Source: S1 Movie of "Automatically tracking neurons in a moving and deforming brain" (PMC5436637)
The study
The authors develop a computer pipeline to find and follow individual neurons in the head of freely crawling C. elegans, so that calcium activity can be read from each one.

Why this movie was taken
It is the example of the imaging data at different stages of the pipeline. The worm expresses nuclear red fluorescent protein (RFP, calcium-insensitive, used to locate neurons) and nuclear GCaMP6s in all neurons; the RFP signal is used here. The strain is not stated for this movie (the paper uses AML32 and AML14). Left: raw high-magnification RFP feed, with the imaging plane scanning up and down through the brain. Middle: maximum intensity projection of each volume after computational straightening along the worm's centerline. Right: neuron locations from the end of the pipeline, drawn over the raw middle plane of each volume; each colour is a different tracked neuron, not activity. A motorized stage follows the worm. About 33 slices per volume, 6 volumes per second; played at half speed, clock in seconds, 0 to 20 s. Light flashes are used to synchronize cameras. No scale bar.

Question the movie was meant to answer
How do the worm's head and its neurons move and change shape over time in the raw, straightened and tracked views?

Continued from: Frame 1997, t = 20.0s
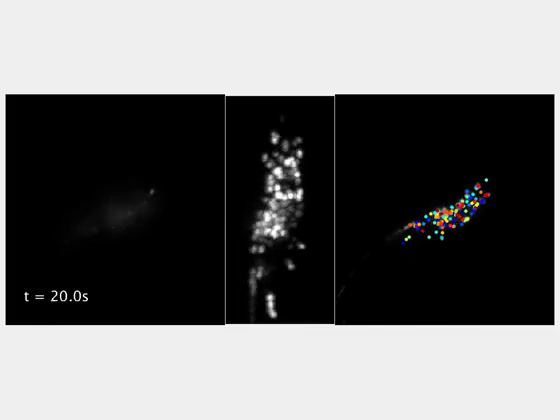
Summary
The worm bends its head with alternating dorsal and ventral body-wall muscles, and the attached ganglia are carried along. RFP in neuronal nuclei shows this movement but not muscle force or neural activity. Dorsal and ventral assume that the single file of nuclei is the ventral cord.

A ventral bend peaks near 1.2-1.3 s. A dorsal swing follows by 2.6 s and is held while the body comes round, then deepens sharply at 3.6-3.9 s and renews by 4.9 s. Bends are shallower and slower until about 8.7 s. The head then swings ventrally to a curled nose at 9.8-10.0 s, back dorsally by 10.7 s, and strongly dorsally by 11.7 s after a brief reversal. Dorsal peaks near 12.0, 14.3, 16.0 and 17.9 s, and another near 19.7 s, give a rhythm near 0.5 Hz, with ventral flexion starting again at 20.0 s.

The cord behind the neck repeatedly takes up the head's earlier heading, about 0.2-0.4 s later, so bending probably travels tailward during forward crawling. Sensory feedback through B-type motor neurons, known from other work [PMC8560089], could support this but is not shown.

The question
The movie answers this clearly for bending in the viewed plane, but only partly for three-dimensional deformation. Tracked views at 0.0, 3.9, 9.9, 13.8 and 20.0 s show the ganglia changing heading, arching and recovering while the nuclei keep their broad order, with the cord following. The raw feed shows the same animal one depth at a time, so many nuclei are missed in any plane. Straightening removes most of the bend, but tilts remain at 3.4, 3.9 and 20.0 s, the front leans at 9.9 s, and the second row lies over the cord near 18.3-18.5 s. Depth tilt, small rolls and sampling during motion remain unresolved. The correctness of each neuron's identity cannot be checked from these views.

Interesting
1. The head reorients by roughly 150° dorsally between 0.0 and 20.0 s, about 90° of it by 3.9 s. If the camera orientation is fixed, this could reflect dorsally biased steering. The net turn is fairly certain, but its cause is not. In other work, SMDD neurons sense head bending and their loss makes worms circle ventrally [PMC6010301]. Stage coordinates and longer recordings could test for bias, and SMD and RMD calcium recordings could look for a neural correlate.

2. Head bending becomes regular after about 12 s, following uneven earlier swings. This could mark a change from steering to rhythmic crawling. Confidence is moderate because only about four cycles are seen, and the time between dorsal peaks still varies from about 2.4 to 1.7 s. Head-angle spectra across many worms, with speed and motor neuron calcium, could test it.

3. The ganglia look about 10-15% shorter at 7.0 s, partly recover by 7.4 s, shorten again by 9.9 s, and regain most of their length by 11.7 s. Dorsal and ventral muscles may contract or relax together, but depth tilt is equally possible, so confidence in the cause is low. Three-dimensional distances between tracked nuclei, with muscle calcium imaging, could separate these.

